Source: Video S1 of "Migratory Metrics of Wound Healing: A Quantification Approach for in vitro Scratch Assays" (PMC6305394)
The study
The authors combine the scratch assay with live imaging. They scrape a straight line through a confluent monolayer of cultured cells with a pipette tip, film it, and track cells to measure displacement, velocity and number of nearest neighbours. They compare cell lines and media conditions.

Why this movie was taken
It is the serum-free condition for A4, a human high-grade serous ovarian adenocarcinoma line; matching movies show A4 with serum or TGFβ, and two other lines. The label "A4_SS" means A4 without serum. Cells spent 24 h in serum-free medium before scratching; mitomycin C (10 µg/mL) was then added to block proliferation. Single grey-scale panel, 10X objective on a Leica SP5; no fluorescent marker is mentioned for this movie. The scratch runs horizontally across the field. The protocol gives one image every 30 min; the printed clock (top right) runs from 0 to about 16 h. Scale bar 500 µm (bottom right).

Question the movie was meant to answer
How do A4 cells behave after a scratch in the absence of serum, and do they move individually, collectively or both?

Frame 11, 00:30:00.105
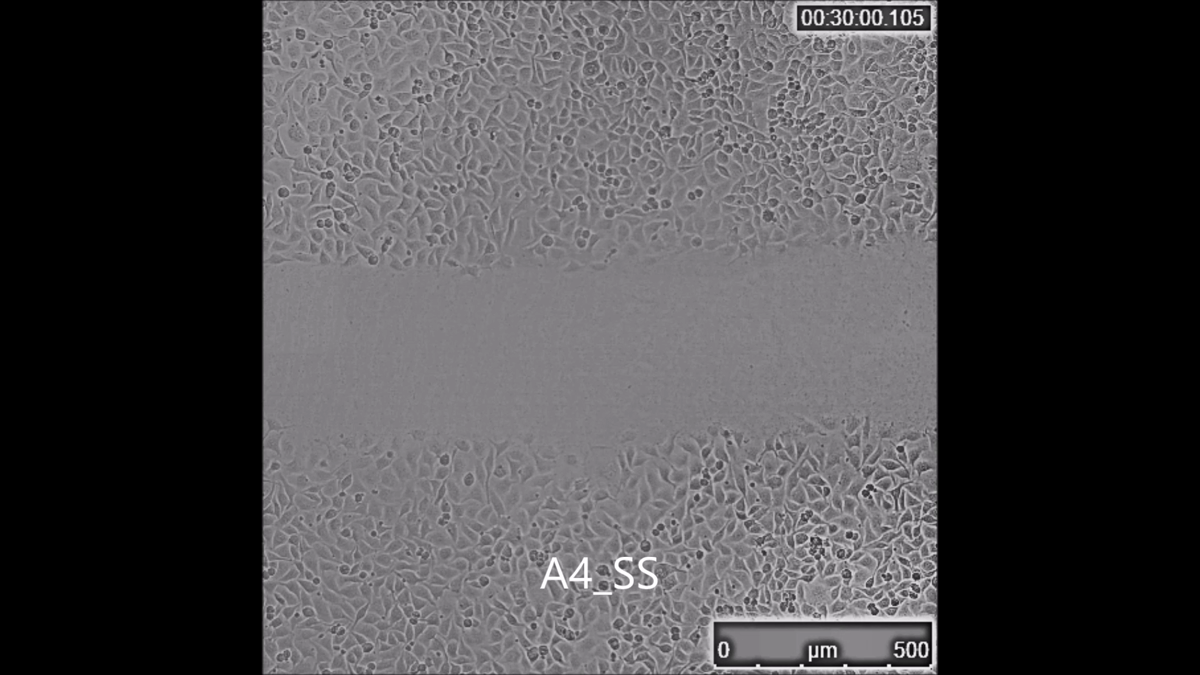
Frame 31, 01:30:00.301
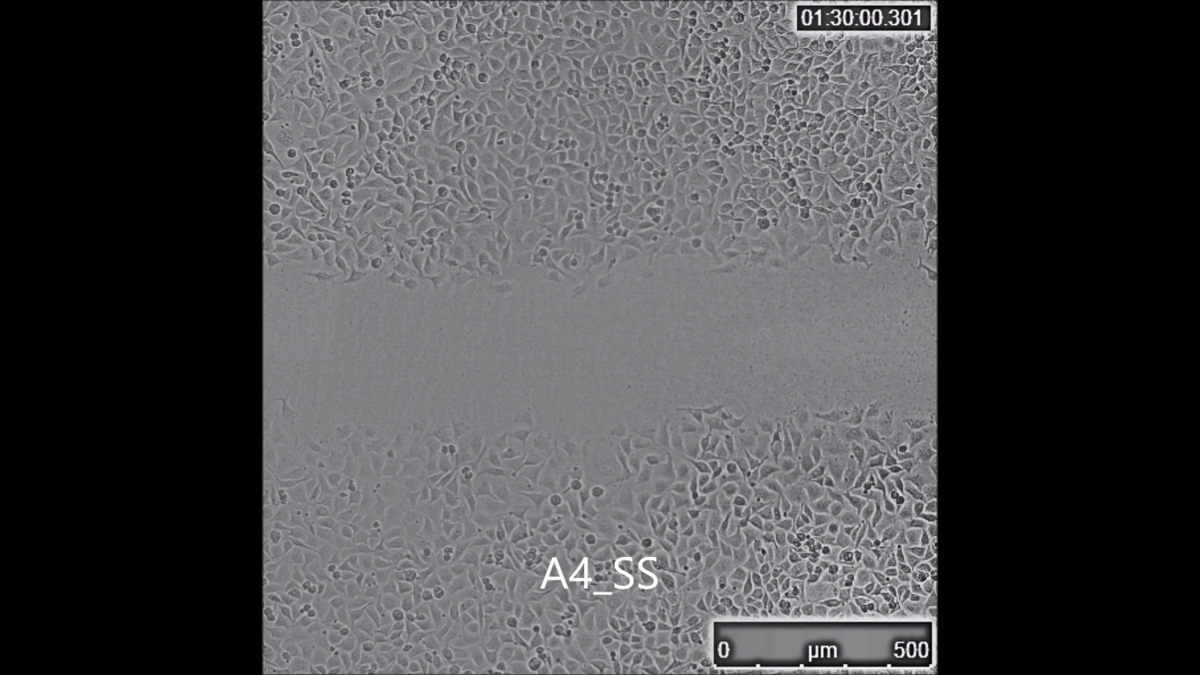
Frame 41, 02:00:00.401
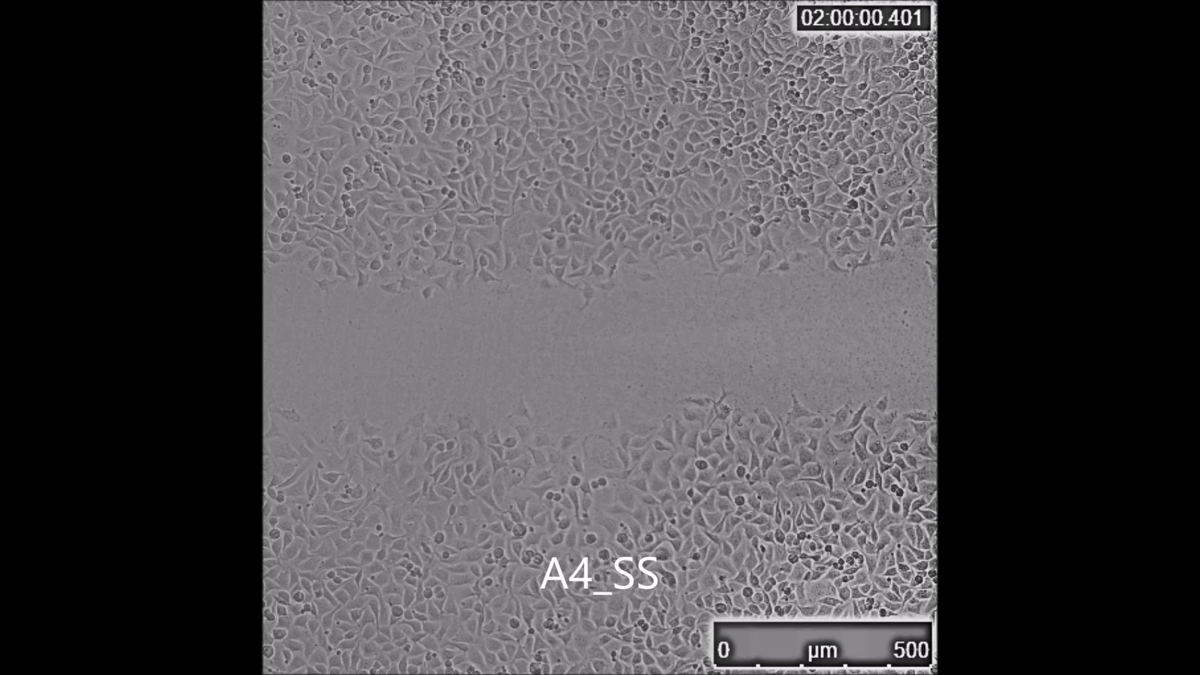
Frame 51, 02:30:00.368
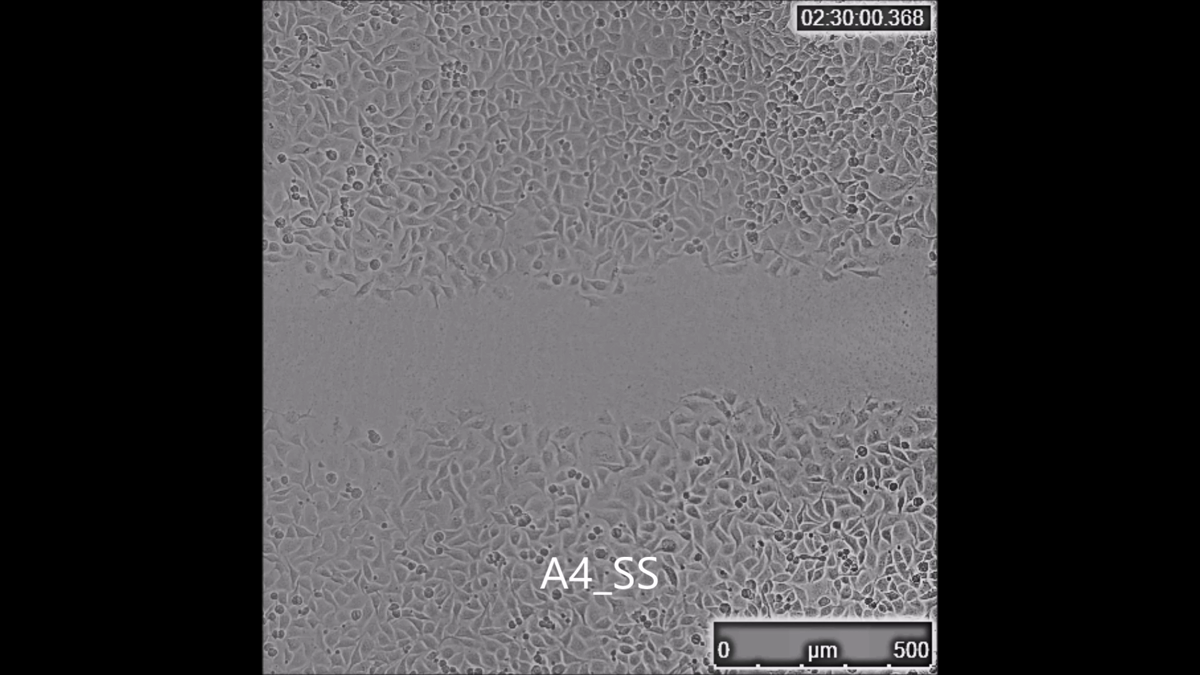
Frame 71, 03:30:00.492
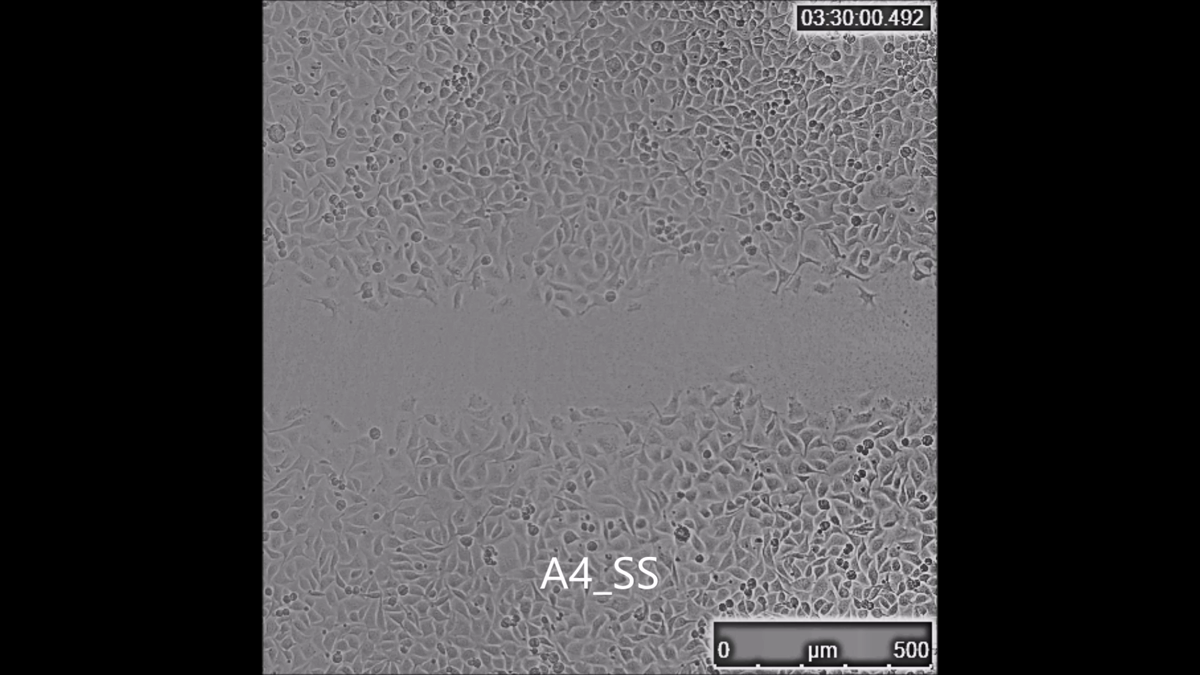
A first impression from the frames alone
Division continues for 16 h despite starvation and mitomycin C, with many mitotic figures still present after closure. Seen: single round cells, some with a metaphase-like dark bar, become touching pairs and then respread, from the first half hour to the last. Rounded cells still look numerous among the loose seam cells at 14-16 h, perhaps more so than at mid-movie, but this was not counted. Known: mitomycin C crosslinks DNA, and cells already past S phase can still divide early on. Inference: divisions after 10 h are hard to explain that way. Either the block is incomplete, or G2-delayed cells escape the checkpoint late, perhaps helped by p53 loss, which is common in high-grade serous carcinoma. Stretching of seam cells could also trigger mitotic entry, as reported in other epithelia. This would mean closure does not measure migration alone.

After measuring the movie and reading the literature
Cancer cells keep dividing despite mitomycin C
In one scratch-wound film labelled as serum-starved and treated with a division blocker, 93 ovarian cancer cell divisions were picked out by eye, spread from the first hour to the sixteenth, so the blocker did not stop division, although whether it slowed it cannot be told.

What cannot be tested comes first: the paper has no starved A4 movie without mitomycin, and no marker shows that the drug acted. The cause of what follows is therefore inferred.

Mitomycin C is added to scratch assays so that closure reflects migration alone. This movie is labelled serum-starved and mitomycin-treated, yet cells divide throughout its 16 hours. The file contains 33 real images half an hour apart. In close-up, cells round up, show a dark metaphase-like bar, become two smaller touching cells and flatten again, for example at 12-13.5 h. I searched for round cells that become pairs, shuffled them and read them without knowing the time. I accepted 93 of 159, some in every two-hour window and 25 at 12 h or later. Correction for missed events gives about 90, 52 and 89 in successive five-hour blocks, with wide errors. Division persists; a late rise, as the first reader wondered, is not supported. Round-cell detections do rise, and cells stay round longer before late divisions, but debris, contrast and crowding could contribute.

Divisions were counted in three of four other movies: OVCA420 starved with mitomycin (13 of 30 candidates), A4 with TGFb and mitomycin (6 of 84, only two after 8 h) and A4 in serum (14 of 84). OVCAR3 was seen but not counted. Image quality differs, so rates cannot be compared, and slowing by the drug is neither shown nor excluded.

The best explanation is an incomplete block. The drug is added after the scratch, mitomycin slows S phase without slowing forks in other cells, and G2 cells escape topotecan in MCF-7, the nearest known result. There, however, 8-16 h was nearly silent, whereas here it holds 56 of 93 divisions. Either S-phase cells also reach mitosis, or exposure was weak. p53 loss is untested. Stretch-triggered mitosis occurs in MDCK sheets, but 18 of 54 late divisions lie in the former wound, against about 16 expected by area; a per-cell test did not finish.

The paper partly foresees this. It deletes tracks ended by 'proliferation or apoptosis' and excludes proliferating cells, but Figure 5 plots closure with no division count. By 10 h, when the gap is nearly closed, perhaps a tenth of cells have divided (rough inference), so migration probably still dominates. What is new is only a timed count in one movie: a caution about the assay.

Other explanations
1) Chance contact of round, loosely attached cells: explains many of the 66 rejected candidates, not the accepted ones (bar-stage single cell, two smaller touching cells, often respreading). Under 3% as an explanation of all. 2) Mitomycin inactive, omitted or movie mislabelled: supplement states 10 ug/mL for S1; nothing in the pixels proves or excludes it. About 25%, one way for the block to be incomplete. 3) G2-delayed cells escaping late, helped by p53 loss: longer late rounding is compatible but confounded by crowding; p53, gammaH2AX and cycle phase not measured. About 20%. 4) Stretch releasing G2 cells (PMC7617330): against it, 18 of 54 late divisions in the former wound versus about 16 expected by area; per-cell test not completed. About 10% as main cause. 5) Contrast drift or duplicated frames: duplicates were collapsed; contrast can bias rates but not create bar-to-pair sequences.

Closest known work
Nearest: PMC2747574 (opened, passages): time-lapse of MCF-7 after 1 h topotecan; G2 cells still divide at all doses. Same kind of escape under a DNA-damaging drug; differs in drug, cell line, and a nearly silent 8-16 h window. Source PMC6305394 (opened) allows for proliferating tracks but gives no rate. PMC4278321 (opened): mitomycin lowers fork abundance, not fork speed; no filming of mitosis found in the passages read. PMC7617330 (opened): wounding releases G2-held MDCK cells into mitosis; no drug. PMC13305267 (opened): mitomycin in a glioma wound assay, dose to be set per line. PMC4174518 (opened): mitomycin-treated Caco-2 wounds for 40 h, single-cell tracking not feasible. PMC7529912 (opened): closure with mitomycin in fibroblasts. PMC12578354 (opened, no mitomycin match). Left as new: only a timed count of divisions in this A4 movie.

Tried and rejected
Raw round-cell counts as a mitotic index: mix debris, loose cells and contrast change. The strict detector suggested an early-to-late rise; the loose-sample correction removed it, and the detector evidently missed more early events. The first detector found few candidates in the TGFb movie because it is noisy; repeated after smoothing with looser thresholds, giving a low yield of 6 of 84. The per-cell seam test did not finish (a check stopped at 6 h). Text output of a check was lost; decoding was rerun in a check. Comparison of rates with serum was abandoned because contrast differs.

